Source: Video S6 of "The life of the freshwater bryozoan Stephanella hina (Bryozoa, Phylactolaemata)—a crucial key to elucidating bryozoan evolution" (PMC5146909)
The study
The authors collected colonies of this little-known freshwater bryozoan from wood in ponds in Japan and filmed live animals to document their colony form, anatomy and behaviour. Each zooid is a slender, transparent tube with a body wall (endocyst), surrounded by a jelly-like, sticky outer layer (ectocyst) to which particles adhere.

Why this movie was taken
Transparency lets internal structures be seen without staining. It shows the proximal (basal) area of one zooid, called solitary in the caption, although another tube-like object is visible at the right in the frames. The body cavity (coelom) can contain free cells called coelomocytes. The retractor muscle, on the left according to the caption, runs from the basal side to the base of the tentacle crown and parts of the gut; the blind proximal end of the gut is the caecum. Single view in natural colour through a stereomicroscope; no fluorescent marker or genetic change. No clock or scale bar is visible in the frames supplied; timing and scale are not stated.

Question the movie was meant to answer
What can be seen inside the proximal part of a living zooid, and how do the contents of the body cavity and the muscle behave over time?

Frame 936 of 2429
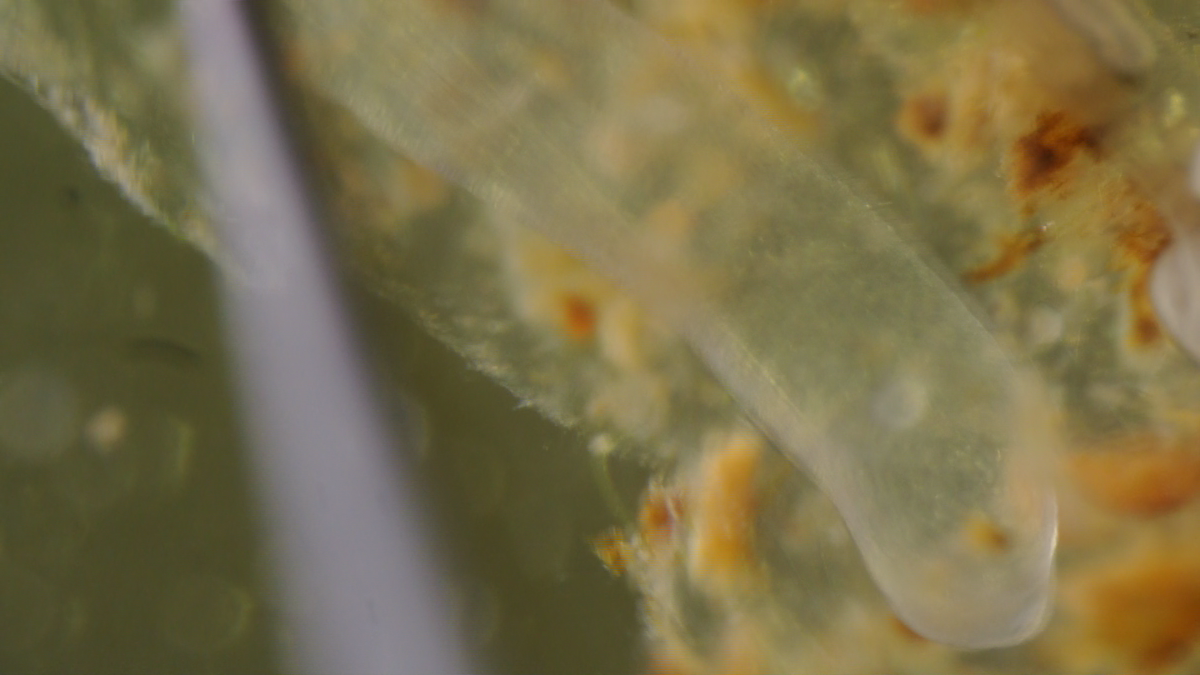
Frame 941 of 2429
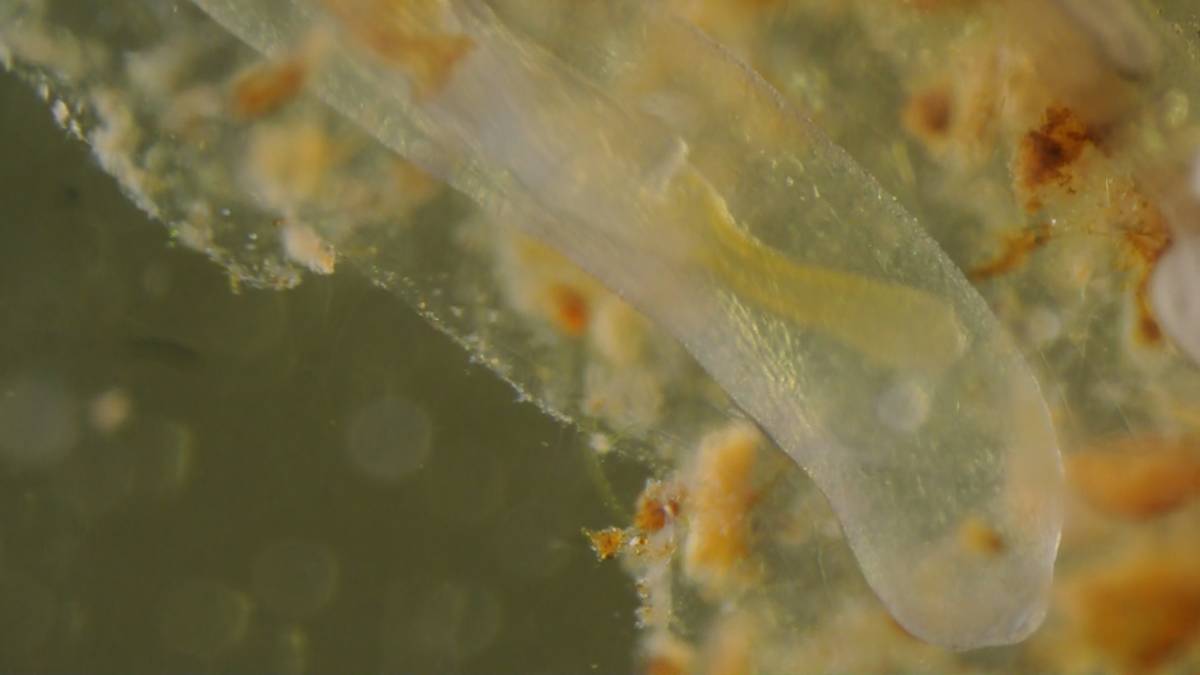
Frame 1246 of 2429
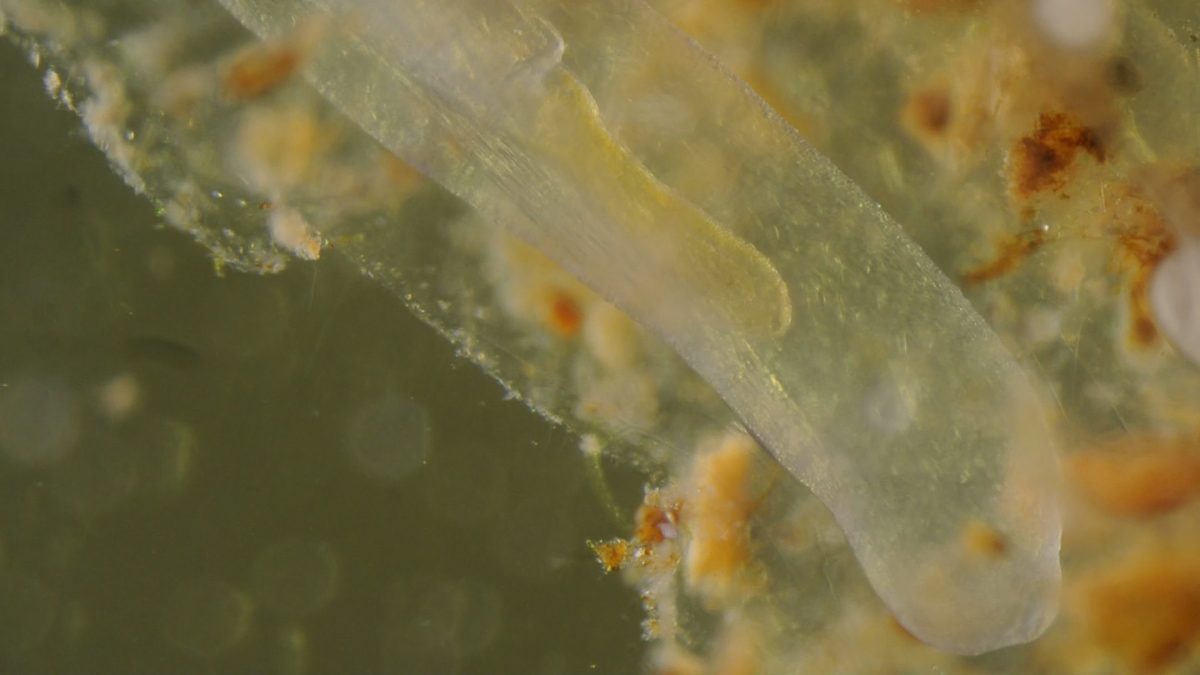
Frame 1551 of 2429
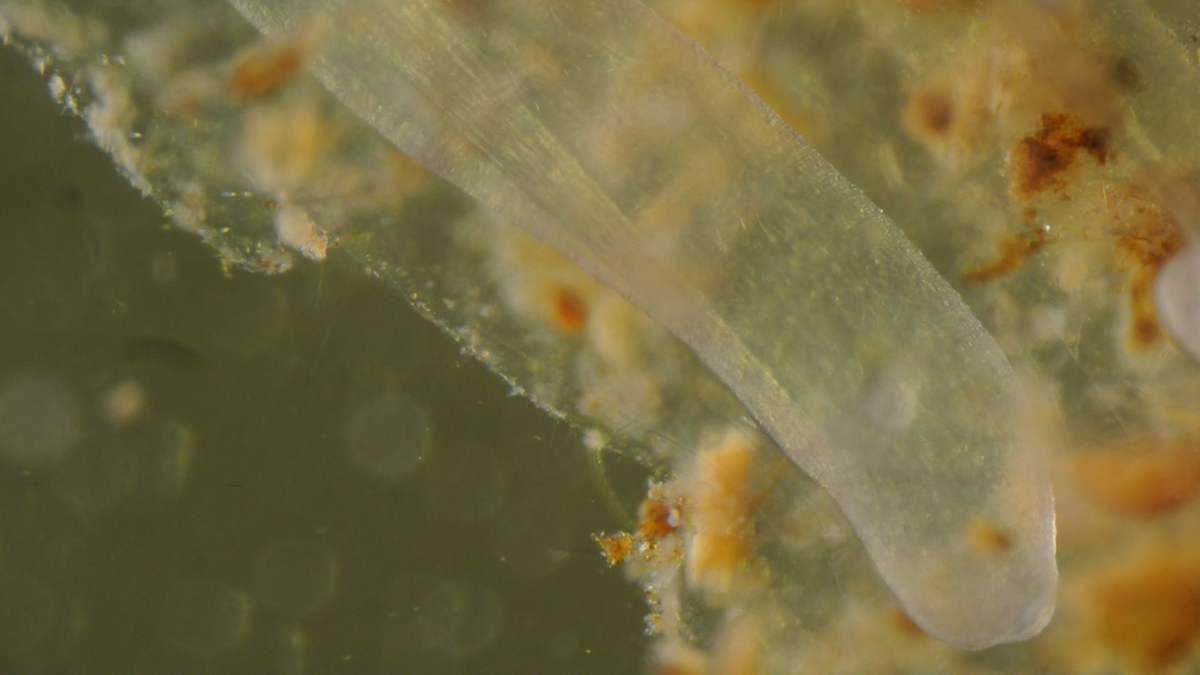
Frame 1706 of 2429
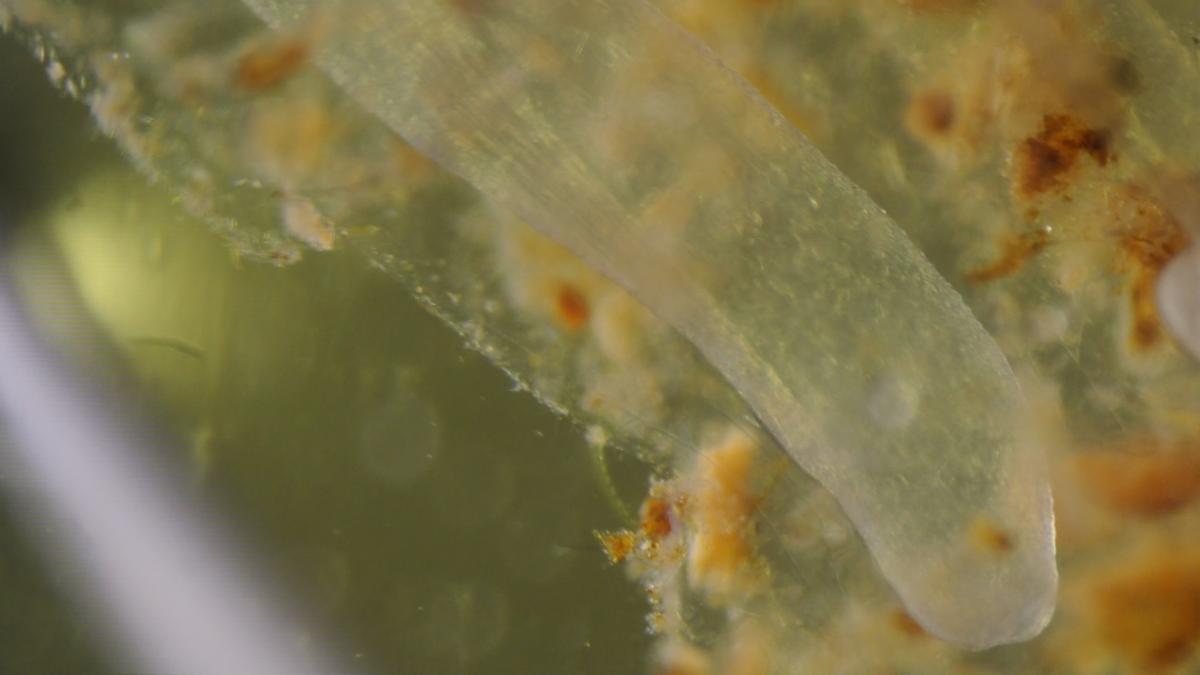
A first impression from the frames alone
Withdrawal within five frames, re-protrusion over hundreds, twice over, in an animal whose retractor is smooth muscle. Seen: the caecum is absent at frames 936 and 1706 and lies deep in the basal coelom at 941 and 1711. Each return outward then waits roughly 150-200 frames and takes several hundred more. Established (PMC7654017, cited in the notes): the retractor fibres of this species are smooth muscle. Inference: a smooth muscle is giving an escape-type jerk, perhaps helped by elastic recoil of stretched fibres or by wall muscle letting go. The similar delay before both returns could be a reflex refractory period or the relaxation time of the muscle.

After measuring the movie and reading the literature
Prodded bryozoan snaps in fast, creeps out slowly
When poked with a tool, this freshwater bryozoan pulled its gut and tentacle crown deep into its tube in roughly a sixth to a third of a second, then eased back out over some 20 seconds, much as the authors already describe for its withdrawal reflex.

The bryozoan in this movie is being poked. A needle crosses the field at frames 921-936 and is gone at 941, by which time the yellow caecum and orange-tinged crown base lie deep in the tube. Another tool, dimpling the water surface, is present at 1691-1711 when it happens again, and prods once more at 1746. Both withdrawals are real; the first reader left out the tool.

What cannot be tested comes first: there is no clock or scale, and only every fifth frame was available. Only event 1 is clean. The needle had already moved the zooid's base about 16 pixels and the ectocyst rim about 56 by frame 936. From 936 to 941 the base moved about 5 more, while the caecum travelled at least 535. That argues against a splice or simple pushing. File sizes and S2's '30 s' caption suggest about 30 frames per second, so withdrawal takes at most about 0.17 s, or 0.33 s with settling. The muscle shortens by perhaps half, with its origin judged by eye.

The return does not wait 150-200 frames. Creep is detectable 60 frames after the last prod in both events and accelerates smoothly. Counted from the second withdrawal instead, the delay is 95 frames, so two events prove no fixed interval. Slow retractor relaxation and slowly rising wall pressure fit equally well; a refractory period is untested.

A tool precedes withdrawal in four of four events in S6 and S4, and the return is slow in five of five protrusions. The full cycle repeats in one of four other movies, S4. S2 withdraws quickly with no tool seen. S7 goes against a simple trigger: some contacts cause nothing and no return is filmed. In S14, without ectocyst and anchor, the trunk shortens but the crown stays out, as the authors explain.

The paper already describes provoked retraction, slow re-expansion and pressure-driven protrusion. Its Figs 1c, 4c, 5 and 7 show the muscle and positions but no speeds. The 2020 study found this retractor exclusively smooth, as in four other phylactolaemate genera, with Fredericella partly striated. So the proposed contrast with striated phylactolaemates has little to compare.

Elastic recoil is unproven: beaded fibres follow event 1 but are not reproduced in event 2's measurement.

Verdict: a real, tool-evoked reflex, already known. What is left is one rough speed and two creep timings, useful only if re-filmed with a clock and scale.

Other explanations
(a) Cut or dropped frames: ~4%. Against: between 936 and 941 the basal tip moves only ~5 px; S4 and S2 are similarly quick. For: unseen frames between kept ones.
(b) Tool or water pushes the polypide in: ~5% as main cause. Against: caecum moves >=535 px and stays in after the tool leaves. For: ectocyst rim shifts ~56 px in event 1 and the whole view in event 2.
(c) Elastic recoil as a substantial contributor: ~15%. For: beaded fibres in event 1. Against: not reproduced in event 2 (1 of 2); stretched fibres stay extended until touched (886-931, 1551-1701).
(d) Reflex refractory period: ~5%. The needed test, a second prod during the hold with a measurable response, exists once (1746) and is uninformative because the animal was already in.
(e) Slow retractor relaxation versus slow rise of wall pressure: about even; not separable here. The smooth acceleration fits both.

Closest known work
Nearest: PMC5146909 (opened): same movie; reports provoked retraction, slow re-expansion, and the anchor's role. What is left as new is only a rough speed and the creep timing, from n=1 and n=2. PMC7654017 (opened by keyword): same species, retractor exclusively smooth; no kinetics in the passages. PMC5688826 (opened by keyword): smooth retractors in four other genera, Fredericella partly striated; no speed in the passages. PMC7317743 (opened by keyword): review; retraction as defence, protrusion by wall compression. PMC10952699 (opened by keyword): Hirosella anatomy; no kinetics found. PMC5167519 (abstract only): annelid smooth and striated muscle. Fast retraction in marine bryozoans is recalled from older literature and was not checked.

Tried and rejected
Profile tracking beyond ~25-50 px of outward motion: correlation falls below 0.8, later values discarded. Fibre crimp as proof of slack or recoil: 1 of 2 events. Fixed delay in S4: the tip threshold jumps between values during the hold, no onset quoted. 'Basal wall does not move': narrowed, since it shifts ~16 px with the needle. S7 as support for a fast-slow cycle: dropped, no return seen and some contacts fail. Frame rate from file size: inference only; other movies' decoded labels run to about half their stated frame counts and S14 breaks the MB/frame rule. Searches found no kinetic paper.

